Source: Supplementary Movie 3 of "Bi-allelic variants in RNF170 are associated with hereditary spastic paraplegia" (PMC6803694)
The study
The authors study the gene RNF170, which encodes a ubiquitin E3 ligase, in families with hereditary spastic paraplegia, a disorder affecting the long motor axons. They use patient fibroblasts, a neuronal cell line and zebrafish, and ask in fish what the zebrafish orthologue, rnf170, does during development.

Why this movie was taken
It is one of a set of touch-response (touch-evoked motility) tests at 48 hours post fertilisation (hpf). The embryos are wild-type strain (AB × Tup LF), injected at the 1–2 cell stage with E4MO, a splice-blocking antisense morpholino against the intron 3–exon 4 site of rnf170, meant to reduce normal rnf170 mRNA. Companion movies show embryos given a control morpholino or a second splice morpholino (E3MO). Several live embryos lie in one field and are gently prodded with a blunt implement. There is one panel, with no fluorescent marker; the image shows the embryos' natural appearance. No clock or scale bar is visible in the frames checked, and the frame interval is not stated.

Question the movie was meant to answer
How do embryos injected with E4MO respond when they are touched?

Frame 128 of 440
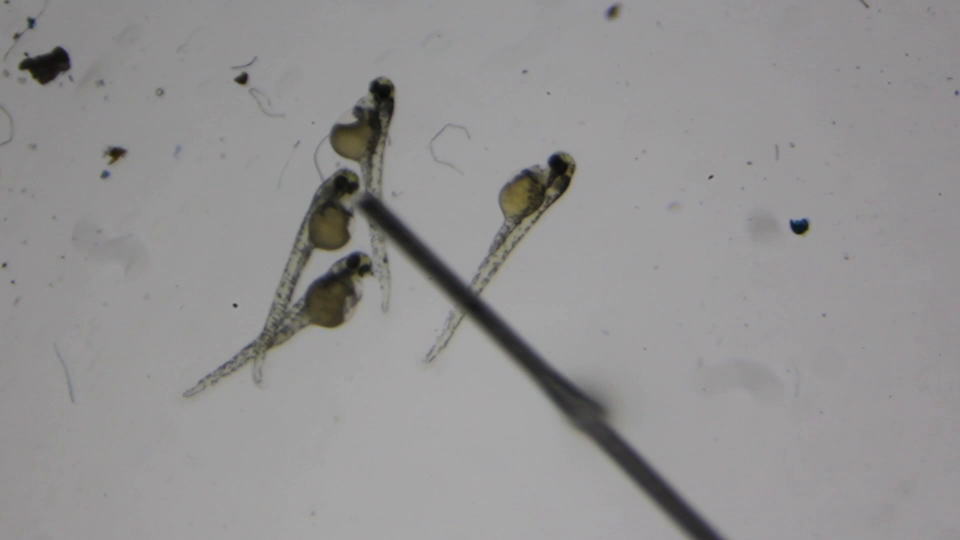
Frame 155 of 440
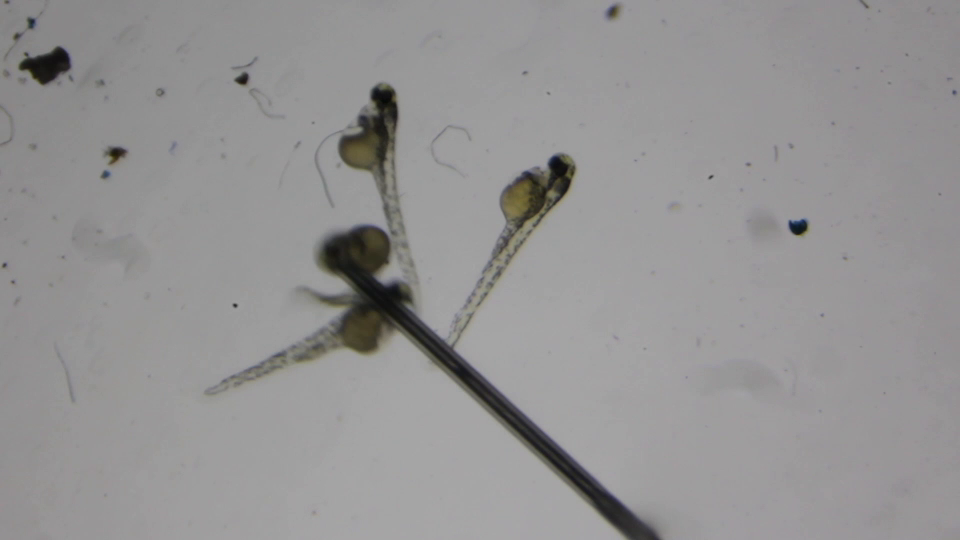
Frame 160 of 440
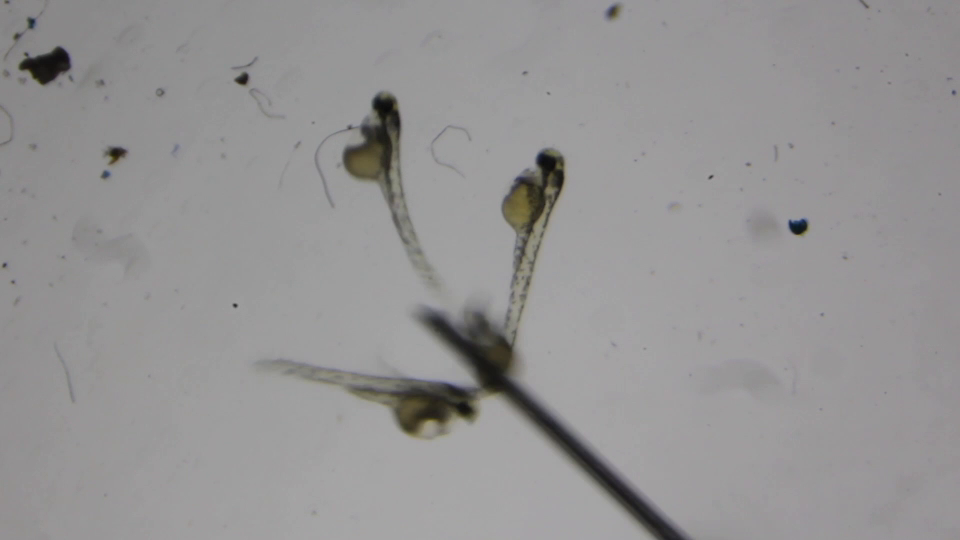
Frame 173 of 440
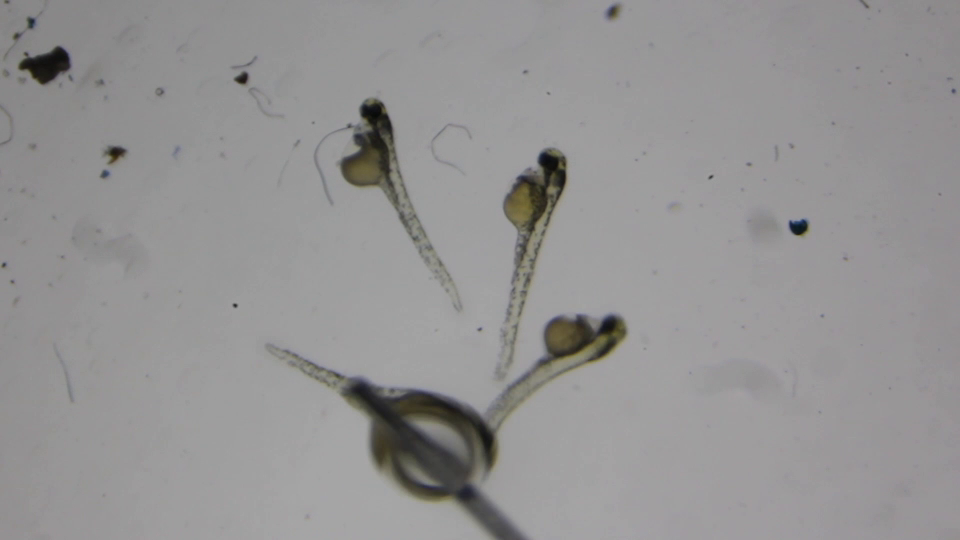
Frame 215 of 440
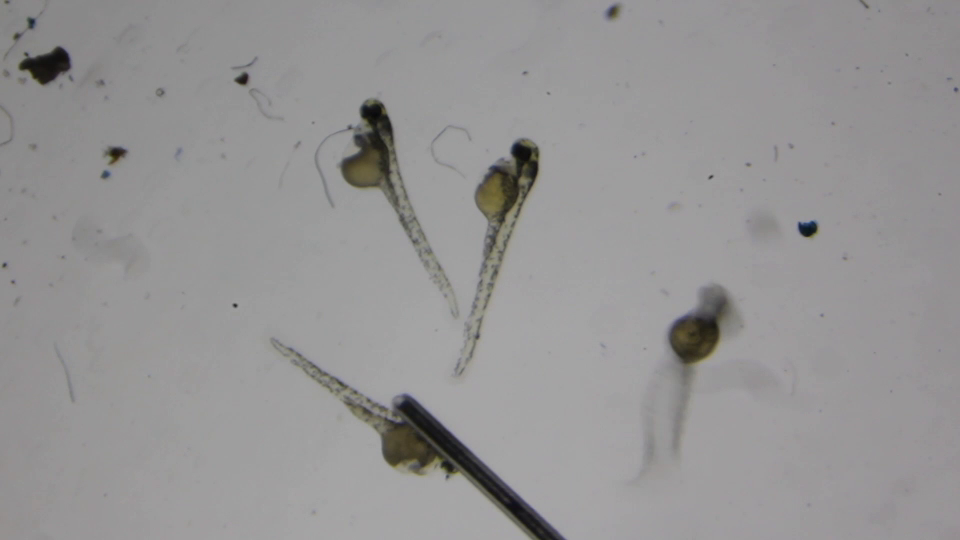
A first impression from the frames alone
Vigorous left-right beating pivots about the yolk and gives little net travel. Frames 189, 201, 214 and 215 show a fairly sharp yolk, with the head smeared into two lobes and the tail into two pale edges. The trunk is therefore alternating with large head yaw while the centre of the body barely advances. In general, a bend wave delayed from head to tail gives efficient thrust, whereas near-simultaneous contraction along the trunk mainly makes the fish wag. Inference: the rhythm circuit and muscle work, but intersegmental delay or caudal drive may be poor. This would be a more specific defect than failure to respond. A bulky yolk, immaturity or viscous drag could give the same picture.

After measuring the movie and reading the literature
Lone swimming morphant beats hard, loops, travels slowly
One of four fish embryos with reduced rnf170 beats its tail hard for about 45 frames but moves slowly round a loop instead of darting away as controls do; the film is too slow to say whether its nerve timing is faulty.

The deciding test, high-speed tracking of the body wave in this fish and in matched controls, cannot be run on these movies. The proposed timing defect is therefore untested.

What is seen is one episode in one of four E4MO fish. From about frame 174 to 221, clear of the probe, it beats hard: the yolk stays fairly sharp, the head smears into two lobes and the tail into two pale edges. That part of the first report is right.

The statement that the centre barely advances is only partly right. The smoothed yolk path is 369 px, about one and a half body lengths, with 91 px net displacement. In three straighter runs most of the path is real progress, for example 74 of 86 px in frames 175-184. The fish turns about 400 degrees, nearly all one way (with checks where a neighbour spoils the automatic heading). It travels slowly, about 0.03 body length per frame, and loops. One control covered about 390 px in four frames or fewer, and others vanish within a few. If frame rates match, that control is about twelve times faster.

Does the smear show a failed head-to-tail wave? In nine early frames the tail blur pinches 120 +/- 9 px behind the yolk, then fans out. In six later frames there is no clear pinch at that place, and none at rest. In simulation a standing wave matched the early pinch at two of three wavelengths and a travelling wave at one of three. The match is easier for a standing wave, but the model is crude and exposure is unknown. Healthy larvae themselves have a fast body wave and swing the head (PMC7481021). So the pinch neither shows nor excludes a defect.

The likeliest cause, inferred, is a less affected morphant with a bulky yolk and delayed or weakened drive. E4MO fish are short, small-headed and large-yolked (Fig 4a), and the source reports weak motor-neuron staining. Against simple weakness, the beating is long and vigorous. Slow swimmers occur in both other morphant movies, but the E3MO fish is about three times faster, the AUGMO fish were not tracked, and neither movie clearly repeats the spindle.

The paper covers poor escape; no passage found mentions this swimmer. The nearest known case is loss of MCoD neurons, giving C-shaped beating and more yaw (PMC8921517). What is left is small: in this one fish, touch-test handling was followed by sustained beating, so loss of movement was not total.

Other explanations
1. Loss of head-to-tail delay or caudal drive (first reader's reading), about 0.15. For: the trunk spindle with an early pinch. In a simple simulation pinned at the yolk, a pure standing wave matched the pinch at 2 of 3 wavelengths (130 and 150 px) and a pure travelling wave at only 1 of 3 (130 px, about 0.54 body length); mixtures also matched. Such a short wave may be unnatural: healthy larvae have a curvature wave of 3.3 body lengths per beat. Against: travelling waves did match at 130 px in every exposure tried; a fast wave, meaning nearly simultaneous bending, is also what healthy larvae show, so it need not be a defect; the far-caudal kink is probably passive; the pinch was not clear in the 6 later frames. The simulation has no turning, water or muscle.

2. Left-right or vestibular asymmetry giving the looping, about 0.10. For: about 400 degrees of one-way turning. Against: one fish, one episode; tilt not assessed; it passes a neighbour.

3. Exposure or strobing artefact, about 0.3 for the pinch alone, not for the slow travel. For: frame interval and exposure unknown; pinch position changes later. Against: SD of 9 px over nine successive frames.

4. Probe push or water current, about 0.05 for the swim. For: the episode begins after the probe pushes nearby fish. Against: the probe is away from the fish in 177-221, and the fish stops abruptly near 222. Ring-like tail loops at 402-414 look like lensing at the probe's meniscus (inference).

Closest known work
Nearest opened: PMC8921517 (passages). Larvae with MCoD V0v neurons ablated replace S-shaped with C-shaped bends, show more head yaw and disturbed rostral-caudal motor timing; it also says 2 dpf swimming is less refined than 4-5 dpf. Same: large yaw and doubtful axial coordination. Differs: slow swimming, laser ablation, midline analysis and nerve recordings, not rnf170. Left as new: only the description of one E4MO fish with sustained slow looping beats.
PMC7481021 (passages): healthy fish-larva escape swimming has a travelling curvature wave at 3.3 body lengths per beat and side-to-side head motion. Differs: no morphants.
PMC8492062 (passages): model of developing zebrafish swimming; rostral alternation sways the rest of the body. Differs: simulation.
PMC4213728 (abstract only): manganese-treated larvae swim in circles. Differs: toxic exposure.
PMC4118878 (abstract only): adult myotonia transgenics with altered body waves. Differs: adult, muscle channel.
PMC6803694 (source, passages opened). One dedicated search found no rnf170 swimming-kinematics paper.

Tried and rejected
Tail pinch as proof of a standing wave: rejected, since a 130 px travelling wave also matched, though 150 and 170 px ones did not. The first simulation (shortest wavelength 170 px) had looked more favourable to a standing wave. Matched control beat pattern: not possible, controls leave in 1-4 frames. Beat frequency: not measurable, beats blur within a frame and frame rate is unknown. A larger simulation gave no output and was rerun smaller. Tail loops at 402-414 rejected as likely lensing.

